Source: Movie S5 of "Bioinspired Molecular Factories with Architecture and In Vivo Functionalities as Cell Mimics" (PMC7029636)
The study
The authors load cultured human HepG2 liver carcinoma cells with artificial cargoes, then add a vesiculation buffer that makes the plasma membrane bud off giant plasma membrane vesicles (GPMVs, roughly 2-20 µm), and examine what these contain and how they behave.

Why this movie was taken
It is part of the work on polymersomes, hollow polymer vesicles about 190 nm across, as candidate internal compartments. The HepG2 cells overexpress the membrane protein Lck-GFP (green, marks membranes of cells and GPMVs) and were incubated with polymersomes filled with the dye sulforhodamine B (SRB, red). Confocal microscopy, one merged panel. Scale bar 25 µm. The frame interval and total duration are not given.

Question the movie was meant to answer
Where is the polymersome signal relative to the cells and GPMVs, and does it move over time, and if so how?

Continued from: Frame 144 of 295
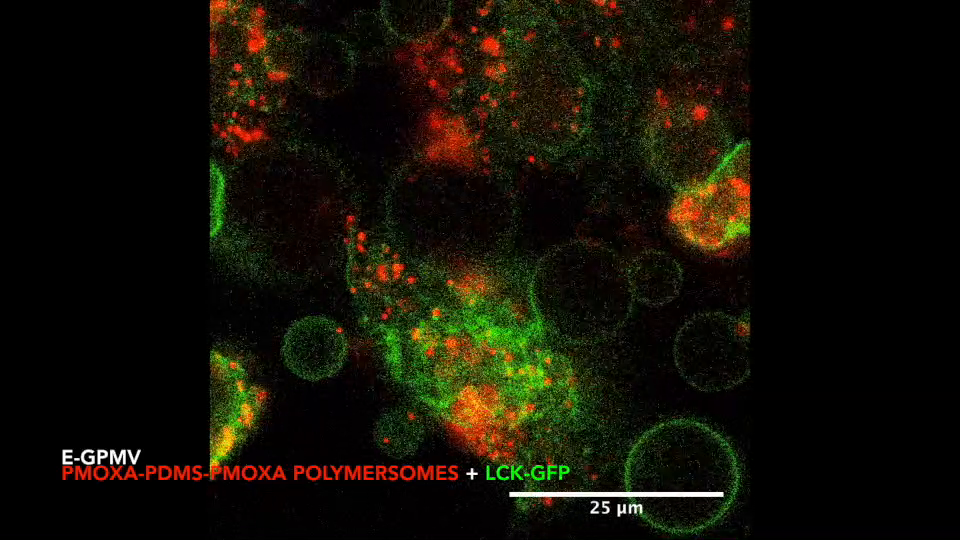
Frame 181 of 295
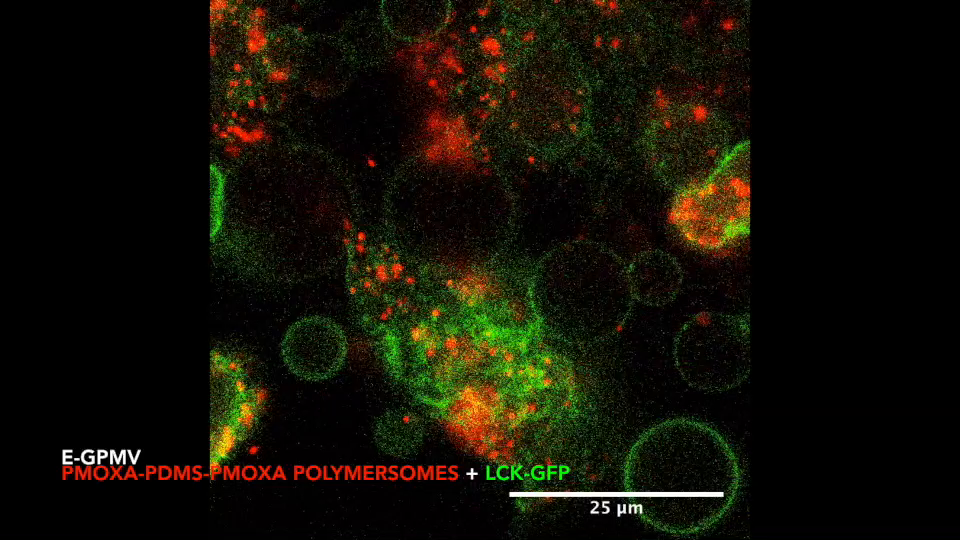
SRB cargo leaves the focal plane at two GPMVs, and on one it can be followed as it does so. On the roughly 9 µm vesicle, the spot at the right turns into a faint broad haze inside the upper part of the Lck-GFP outline, then reappears as a blurred spot near the top rim. Its blur while inside the outline fits a particle sliding over the out-of-focus cap of the vesicle better than detachment or a large cluster. The roughly 7.5 µm vesicle loses its rim spot early and stays bare, which may be the same kind of excursion, or detachment.

In the small GPMV, two spots about 4 µm apart are followed by one at a time, which crosses to the left and ends at the upper right, always within the outline.

A spot lies about 3 µm outside two large GPMVs, and another appears briefly beside the left-hand cell body, supporting free extracellular cargo. By contrast, a spot at the lower edge of the upper Lck-GFP-outlined cell body never moves, so it is probably bound or confined, like most cell-body puncta; one punctum in the central cell does creep by about 1 µm.

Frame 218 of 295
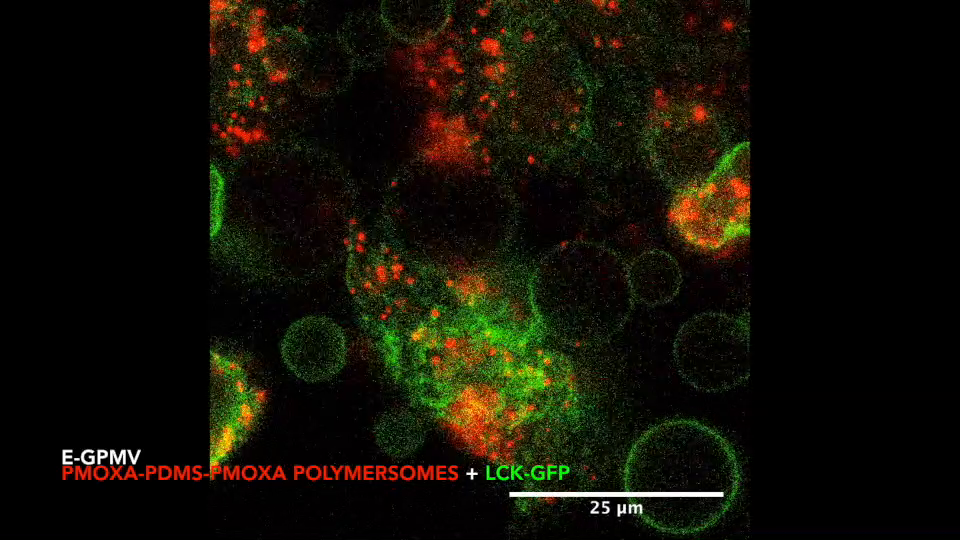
SRB cargo keeps moving along the GPMV membranes, and the roughly 12 µm vesicle beside the central cell carries two such spots at once. One moves scan by scan from the lower right of the Lck-GFP rim to the bottom, about 5 µm in all. A second appears at the upper left and steps back and forth there. Both stay about one radius from the centre and neither enters the interior. Because they move differently, rotation of the vesicle cannot carry both; loose attachment to a fluid membrane fits, with the side of the membrane unresolved.

On the roughly 9 µm GPMV, the blurred spot becomes compact on reaching the rim, goes back and forth along its upper part, then fades at the left. Its earlier blur was therefore probably defocus rather than a large cluster.

In the small GPMV, one spot at a time travels from the upper right to the bottom and left edge, within the outline, before none is in focus. The fixed spot under the upper cell body and most cell-body puncta still hold their places.

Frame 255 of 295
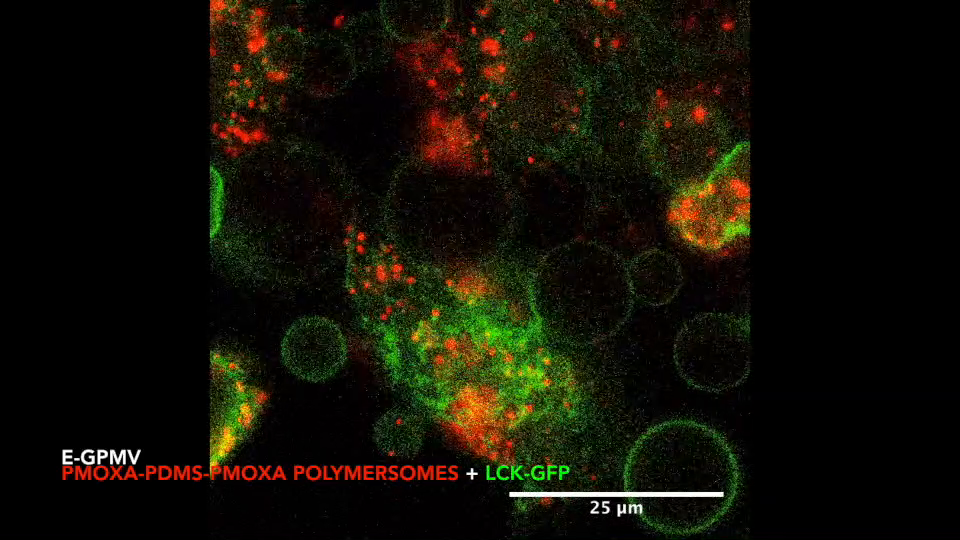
The small GPMV still carries at least two SRB cargoes. After several scans with none in focus, a spot appears at its left edge, then one at its right edge, and finally two about 4 µm apart, one near the centre and one at the lower rim. Their return again favours drift out of focus over escape, although new arrivals cannot be excluded.

Along the left rim of the large GPMV above the central cell, a spot moves about 4.7 µm down and 1.8 µm back up, then vanishes. On the roughly 12 µm vesicle, one spot steps around the upper left while the other lingers at the bottom before fading, both always about one radius from the centre. These reversals fit Brownian motion on or near the membrane rather than directed transport.

The roughly 7.5 µm GPMV regains a spot at its rim, then apparently just inside it, before losing it again. This may be the same cargo that was bare from view earlier, so absence there need not mean detachment. The fixed spot under the upper cell body and most cell-body puncta remain in place.

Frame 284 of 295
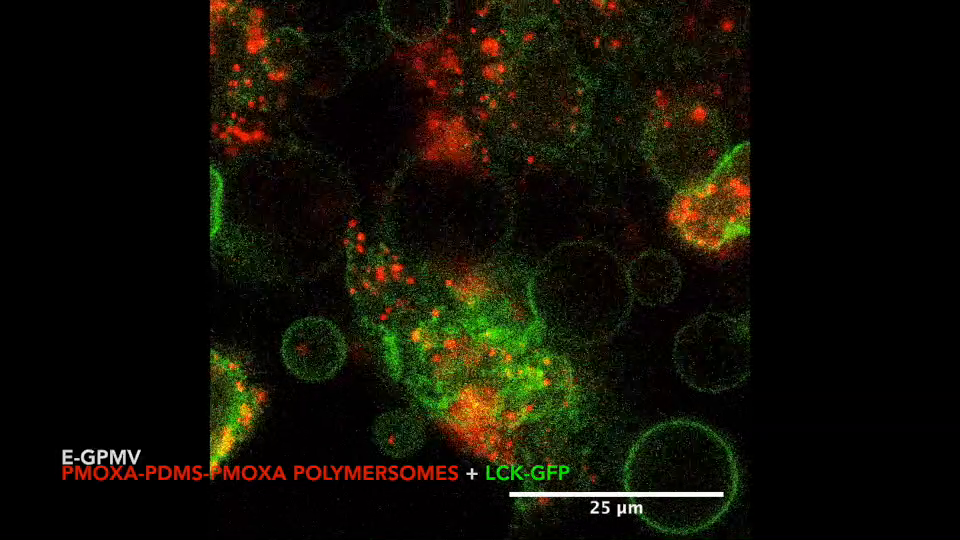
The roughly 7.5 µm GPMV now shows an SRB spot moving across its outline, and the way it blurs points to the membrane. A compact spot lies just inside the Lck-GFP rim, then moves inward to about 2 µm and finally to about 1 µm from the centre, where it stays for several scans. Its width doubles, from about 0.6 to 1.25 µm, and its peak falls while its total signal hardly changes, so one particle has probably gone out of focus. A particle in the lumen could also drift out of focus. But here, as on the roughly 9 µm vesicle, spots are sharp at the rim and broad whenever they lie well inside it. Sliding over the upper or lower membrane therefore fits better than diffusion in the lumen, and the side of the membrane stays open.

In the small GPMV, the two spots separate to about 4.6 µm, close to 1.8 µm, then part to about 2.9 µm. Only one, low in the disc, is then seen until its partner briefly returns at the top, as expected for independent motion.

The spot under the upper cell body and most cell-body puncta stay put, while the one at the cell's tip keeps swinging by about 1 µm or less.

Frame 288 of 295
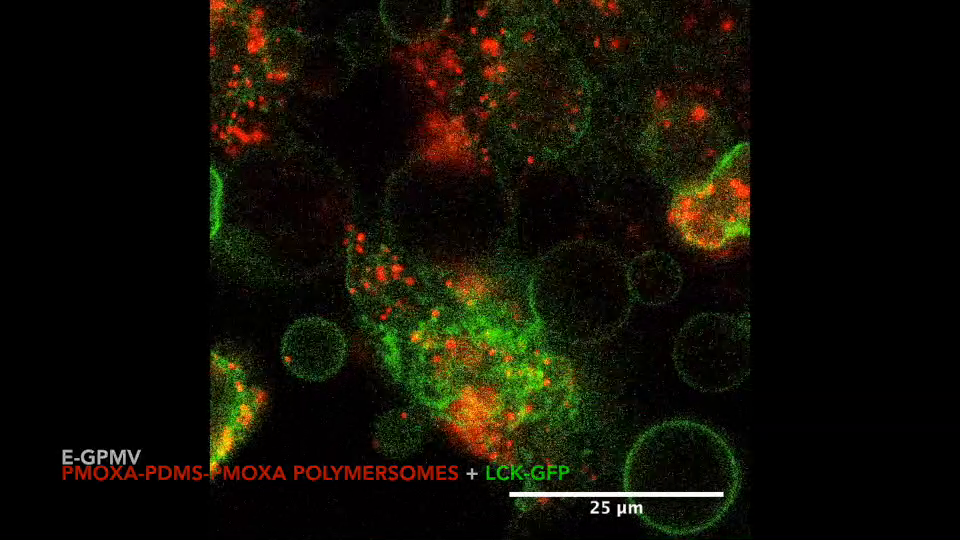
SRB cargo in the outline of the roughly 7.5 µm GPMV has moved back to the rim and sharpened as it arrived. In the one new scan here, the spot lies about 2 µm from its last place near the centre, just inside the Lck-GFP rim, and is compact again, about 0.6 µm wide. Its blur was therefore probably defocus rather than a large endosome or loss of dye. Blurring inward and sharpening at the rim is what a particle crossing the vesicle's upper or lower cap would do. A lumenal particle that happened to return to the focal plane at the boundary, or a different particle, is not excluded.

In the small GPMV, the bright spot is now about 3.3 µm away, in the upper part but within the hazy outline, and a faint one shows at the left edge, perhaps its partner coming back into focus.

The fixed spot under the upper cell body and most cell-body puncta stay put, apart from a roughly 0.6 µm shift at the cell's tip, so cargo there remains much more confined.

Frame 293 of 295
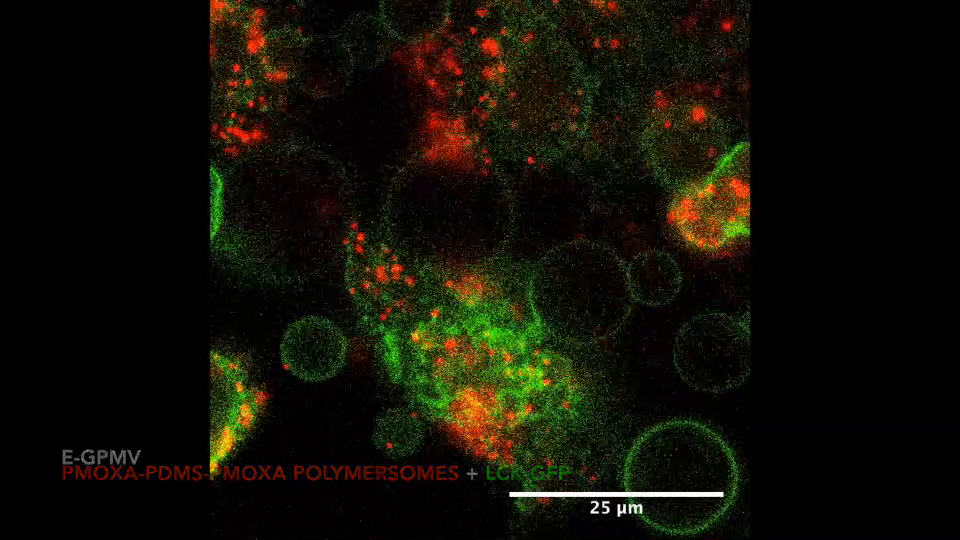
SRB cargo at the roughly 7.5 µm GPMV stays at the membrane instead of returning to the interior. In the one new scan here, its spot has moved about 1 µm along the lower left of the Lck-GFP rim and now lies on it or up to 0.4 µm outside. It remains compact, as it has been whenever it lies on the rim, which fits a loosely held particle sliding along the membrane. The slight outward offset is too small to show which side it is on, so the passage across the outline does not prove that this vesicle contains it.

The small GPMV again shows two spots, about 4.6 µm apart at opposite edges, the lower one brighter. Either the bright particle crossed the vesicle or its faint partner came into focus while it dimmed, so identities cannot be followed at this scan rate.

The fixed spot under the upper cell body and most cell-body puncta stay put, so confinement in the cells persists near the movie's end.

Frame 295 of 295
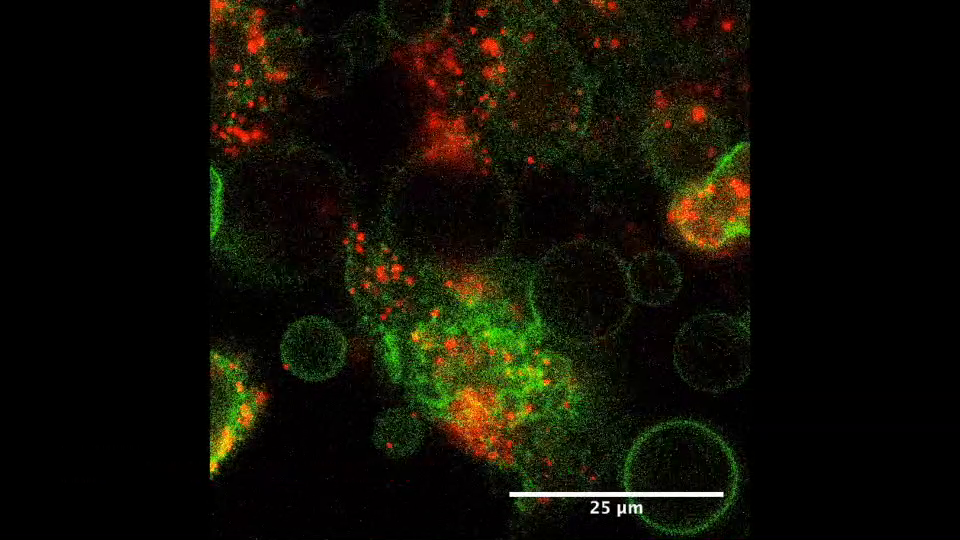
The cells, GPMVs and SRB cargo do not change. The same scan is held while the title fades, so the spot still at the lower left rim of the roughly 7.5 µm GPMV and the two at opposite edges of the small one say nothing about binding.

The movie therefore ends with most SRB still in the cell bodies, in puncta that kept their places, probably because crowding, remaining cytoskeleton or endosomal membranes confine them. Only a few spots belong to GPMVs. These wander and reverse, which fits Brownian motion rather than directed transport, and they do so mostly along the Lck-GFP membrane: sharp on the rims of the larger vesicles, blurred when they cross the outline. In the small GPMV, spots stay bright over the hazy disc and dim at its border, as expected for a membrane cap in focus. Loose attachment to a fluid membrane is thus the best reading. A single plane still cannot tell which side of the membrane they are on, nor whether the polymersomes are intact or wrapped in host membrane.

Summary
Vesiculation buffer makes HepG2 plasma membrane separate from its cortex and bleb into GPMVs, which keep Lck-GFP and can enclose nearby cargo. This was already advanced at frame 1, so the movie shows no budding or cargo loading. It follows what SRB cargo does afterwards, in 69 scans spread over 295 frames of unknown interval.

Most SRB stays in the cell bodies as puncta and masses that keep their places from frame 1 to 295 (median step about 0.06 µm per scan for some 200 puncta), probably confined by crowding, remaining cytoskeleton or endosomes. A few puncta, as at the central cell's tip, swing by about 1-2 µm. Cargo at the GPMVs moves about 0.8-1.4 µm per scan from the first new scan (frame 6). Spots travel around the rims of the roughly 7.5, 9 and 12 µm vesicles and the large one above the central cell, reversing and fading; one covers about 8 µm (frames 109-143). When a spot crosses an outline it blurs, and it sharpens again at the rim (frames 79-104, 143-190, 258-288). In the small GPMV, two spots, once three, move independently over a hazy disc. The GPMVs themselves stay round, without visible fusion or bursting.

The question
The movie answers this partly. Most polymersome signal lies in the cell bodies and hardly moves. A few spots lie at GPMV membranes, and occasional ones are free outside (frames 113, 156-181). GPMV spots move irregularly and reverse, which fits Brownian motion rather than directed transport. Their motion follows the membrane: in more than 100 detections on three vesicles, only eight lay over 0.7 µm inside the rim, and seven of those were broad and out of focus. Sliding over a fluid membrane therefore explains the paths better than free diffusion in the lumen. Which side of the membrane they occupy is not resolved, so encapsulation is not proven. Held scans and the unknown interval prevent a diffusion rate, and spots cannot be equated with single, intact polymersomes.

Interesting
Polymersomes seem to adhere loosely to GPMV membrane and slide along it (frames 10-53, 109-143, 181-233). Another polymersome recording of the study shows the same rim-following, whereas liposomes in a third appear across the lumen, so the polymer surface may matter. Two spots moving differently on one vesicle (frames 194-216) argue against rigid rotation. Confidence is moderate. Fast 3D tracking and a membrane-impermeant quencher of SRB would show the path and the side.

The cell-body puncta stay confined despite extensive blebbing, including a fixed spot that moves no more than about 0.1 µm (frames 1-295). Retention could explain why most GPMVs look nearly empty. The cause is uncertain: in HeLa cells such polymersomes had left endosomes and lysosomes by 24 h (PMC5859287), so endosomes should not be assumed. Endosomal markers, actin or microtubule disruption and a different vesiculation chemistry could test it.

The small GPMV is a flat Lck-GFP disc without a rim, and its spots are bright inside the border but dim at it (frames 19, 61, 113, 293). The focal plane probably grazes a membrane cap, on which the spots move, although soluble GFP or internal membranes could add haze. Confidence is moderate. Z-stacks and a separate membrane dye would decide.

